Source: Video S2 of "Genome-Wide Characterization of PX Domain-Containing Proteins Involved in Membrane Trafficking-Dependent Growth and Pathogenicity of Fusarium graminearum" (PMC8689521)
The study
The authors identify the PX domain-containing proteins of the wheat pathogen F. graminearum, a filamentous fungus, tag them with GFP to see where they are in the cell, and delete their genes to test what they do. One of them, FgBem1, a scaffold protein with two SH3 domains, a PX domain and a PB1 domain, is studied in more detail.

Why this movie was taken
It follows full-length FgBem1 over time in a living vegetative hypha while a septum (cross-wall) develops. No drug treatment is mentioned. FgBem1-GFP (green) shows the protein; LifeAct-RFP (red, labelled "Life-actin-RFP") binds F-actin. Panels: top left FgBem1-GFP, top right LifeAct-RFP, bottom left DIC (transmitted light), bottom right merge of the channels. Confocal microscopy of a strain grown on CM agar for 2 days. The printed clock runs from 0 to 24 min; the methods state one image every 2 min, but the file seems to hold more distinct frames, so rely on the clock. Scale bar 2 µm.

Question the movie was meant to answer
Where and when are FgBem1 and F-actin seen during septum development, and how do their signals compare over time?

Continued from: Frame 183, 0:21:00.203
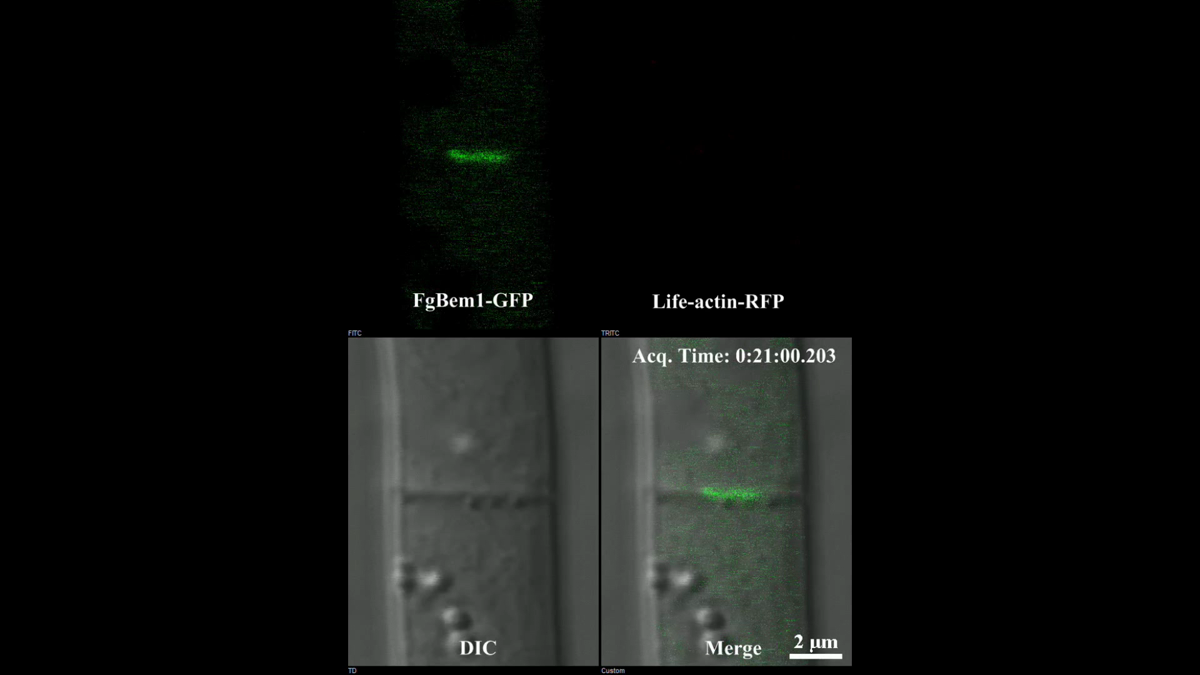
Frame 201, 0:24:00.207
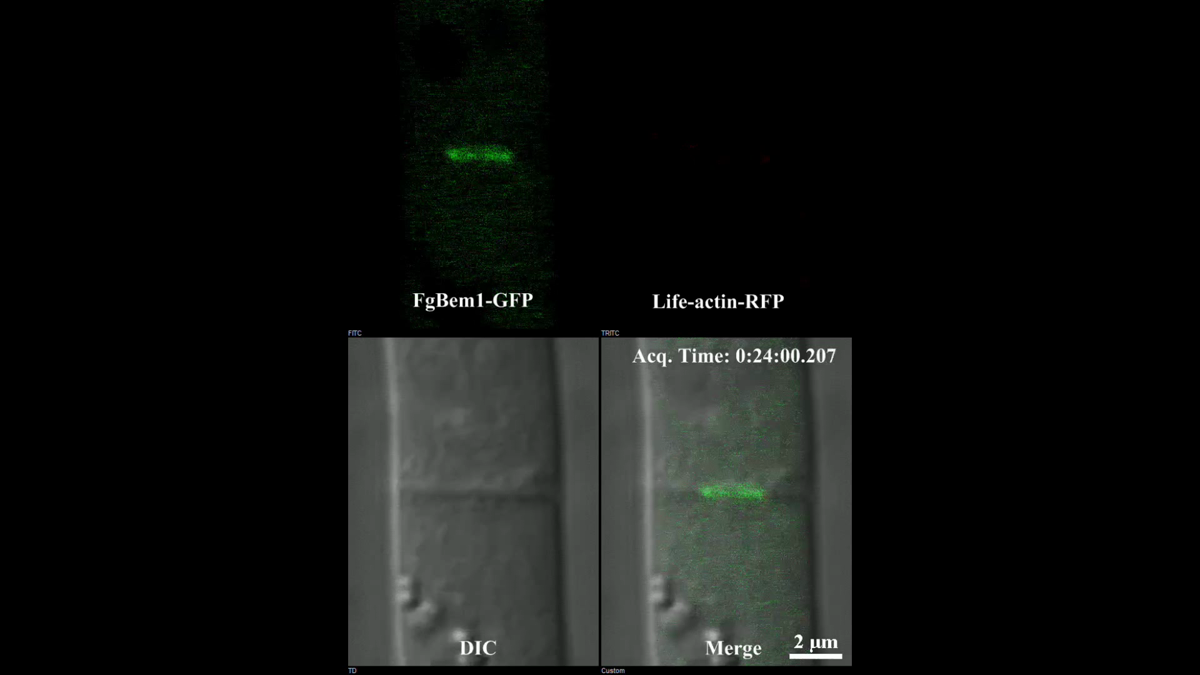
The septum now keeps FgBem1 at its centre even as F-actin makes a brief return. At 22.5 min an oblique LifeAct strand about 1 µm long stood at the middle of the FgBem1 line, mostly on the face away from the granules, and crossed the line exactly where FgBem1 is dimmest; 90 s later only traces near noise remain. It could be an actin cable or cluster passing through a central pore, or an endocytic patch lying just above or below the plane; one optical section cannot tell. Its appearance shows that LifeAct could still report F-actin, so bleaching alone cannot explain the earlier loss, and disassembly gains support.

FgBem1 is no dimmer than at 21 min, giving no sign of release. Its line is about 2.6 µm long, and at both 22.5 and 24 min its ends are about one and a half times as bright as its middle, with peaks about 1.6 µm apart, as at 18 min. A collar around the septum's centre therefore gains support over an even disc. The scaffold thus arrived after the actin ring, moved inward with it and outlasted it, suggesting a role in septum maturation or maintenance that localization alone cannot prove.

Two of the small bodies under the FgBem1 line can still be made out faintly at 22.5 and 24 min, with softer contrast, probably from a focus change, so they may be docked there. The cross-wall remains continuous.

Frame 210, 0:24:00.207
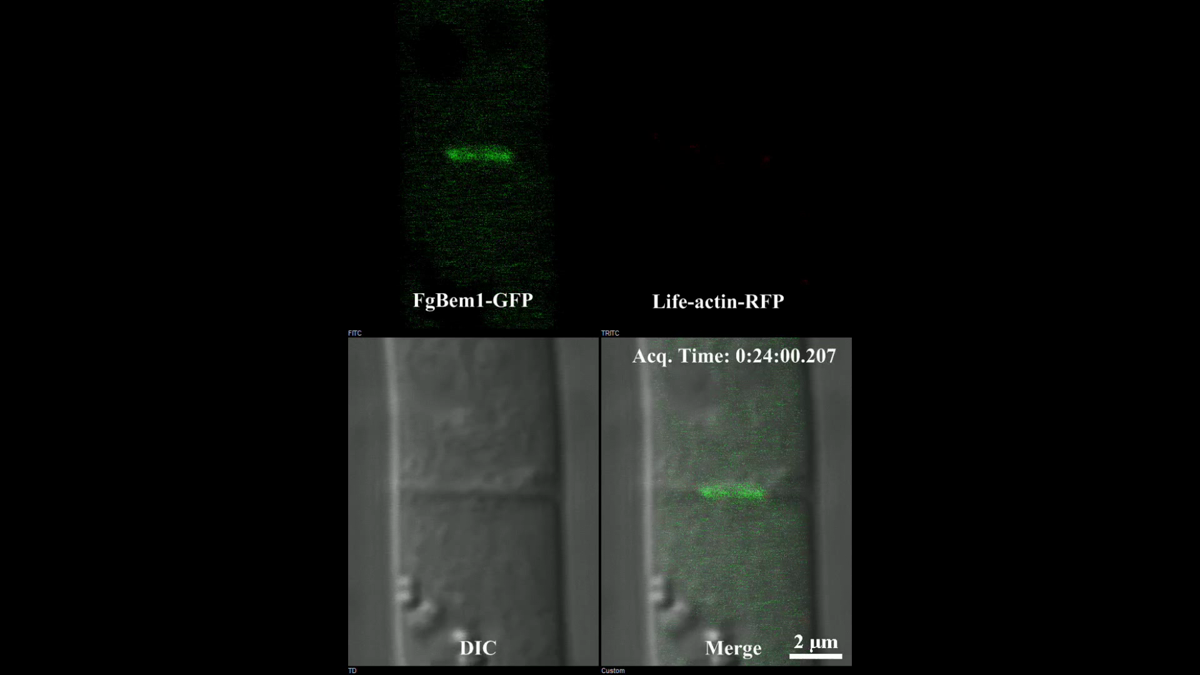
The hypha is still at the same instant: the clock remains at 0:24:00.207, and the FgBem1 line, the cross-wall and the granules are unchanged. The tiny LifeAct specks, one near the end of the FgBem1 line away from the granules, look slightly clearer only through video compression, so they are not a new return of F-actin. The unchanged FgBem1 signal likewise adds nothing about how long the scaffold stays.

The movie therefore ends with a continuous cross-wall, FgBem1 over its middle and F-actin near the detection limit. FgBem1 enrichment became clear only after constriction had begun, and it has outlasted most of the actin, so membrane or septal proteins probably retain it. The line's ends remain about one and a half times as bright as its middle, which fits a collar better than an even disc, although only optical sections through its whole depth could settle the shape. Whether FgBem1 is needed for the septum cannot be judged without the deletion mutant.

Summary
The hypha divides its cytoplasm with an actin ring that closes while a cross-wall grows behind it. At 0 min LifeAct marks the cut ring as two cortical foci, while FgBem1 is mostly cytoplasmic. The ring is closing by 1.5 min and gains F-actin by 3 min, when FgBem1 first stands out as weak patches. By 4.5 min these are streaks ending just behind the actin tips, and at 6 min FgBem1 peaks lie over the actin cores. At 9 min LifeAct is one band and DIC shows a cross-wall from side to side, but two FgBem1 peaks still stand 1.4 µm apart; they can no longer be separated by 12 min. F-actin fades from the outer septum, drops sharply by 13.5 min and is nearly gone by 16.5-18 min, probably through disassembly, with some bleaching possible. FgBem1 keeps rising until 15 min, falls by about a third by 16.5 min, then holds over the central 2.2-2.8 µm until 24 min. It probably moves in with the ring or new membrane, and is then held by septal proteins or membrane. In other fungi myosin drives closure and vesicles supply wall enzymes; neither was labelled here.

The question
The movie answers this clearly for one hypha in one optical plane. F-actin is at the site first (0 min); FgBem1 becomes clear there only after constriction has begun (3 min; stronger at 4.5 min). The two move inward together and overlap at the centre (6-12 min), although actin extends further toward the side walls. They then separate: FgBem1 is strongest at 15 min, when actin is mostly gone, and at 18 and 24 min it is bright with little or no visible actin, so bleed-through cannot explain it. The exact arrival time is uncertain because early FgBem1 is near noise. The movie shows neither when the remaining FgBem1 leaves nor whether septation needs it. In the companion movie, FgBem1 without its PX domain also gathers at closing septa, so PX-lipid binding is not essential for getting there.

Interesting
1. FgBem1 keeps to about the central 40% of the septum from 10.5 to 24 min, and at 18, 22.5 and 24 min its ends are about one and a half times as bright as its middle. It may form a collar about 1.5 µm across, far wider than the 40 nm pore of Zymoseptoria tritici (PMC5656841). In Neurospora the anillin-like BUD-4 likewise covers the inner half of the finished septum and remains after actin-binding proteins leave (PMC4011870), so FgBem1 may mark a similar domain. I am sure of the confinement and moderately sure of the collar. Z-stacks with pore and FgBud4 markers, and FRAP, would test this.

2. The FgBem1 peaks close at about 0.5-0.8 µm/min from 3 to 9 min while their spacing falls from 4.8 to 1.4 µm, then slow to about 0.2 µm/min. A pace that ignores ring size until near the end could be set by wall synthesis. I am moderately sure of the rate, but the cause is a guess; chitin or glucan synthase inhibitors and hyphae of different widths would test it.

3. F-actin briefly returned at 22.5 min as an oblique strand crossing the dim middle of the FgBem1 line. It could be a cable passing through a pore, or endocytosis. The event is visible but single, so its meaning is uncertain. Faster imaging with fimbrin as an endocytic marker, and many septa, would show whether it recurs.

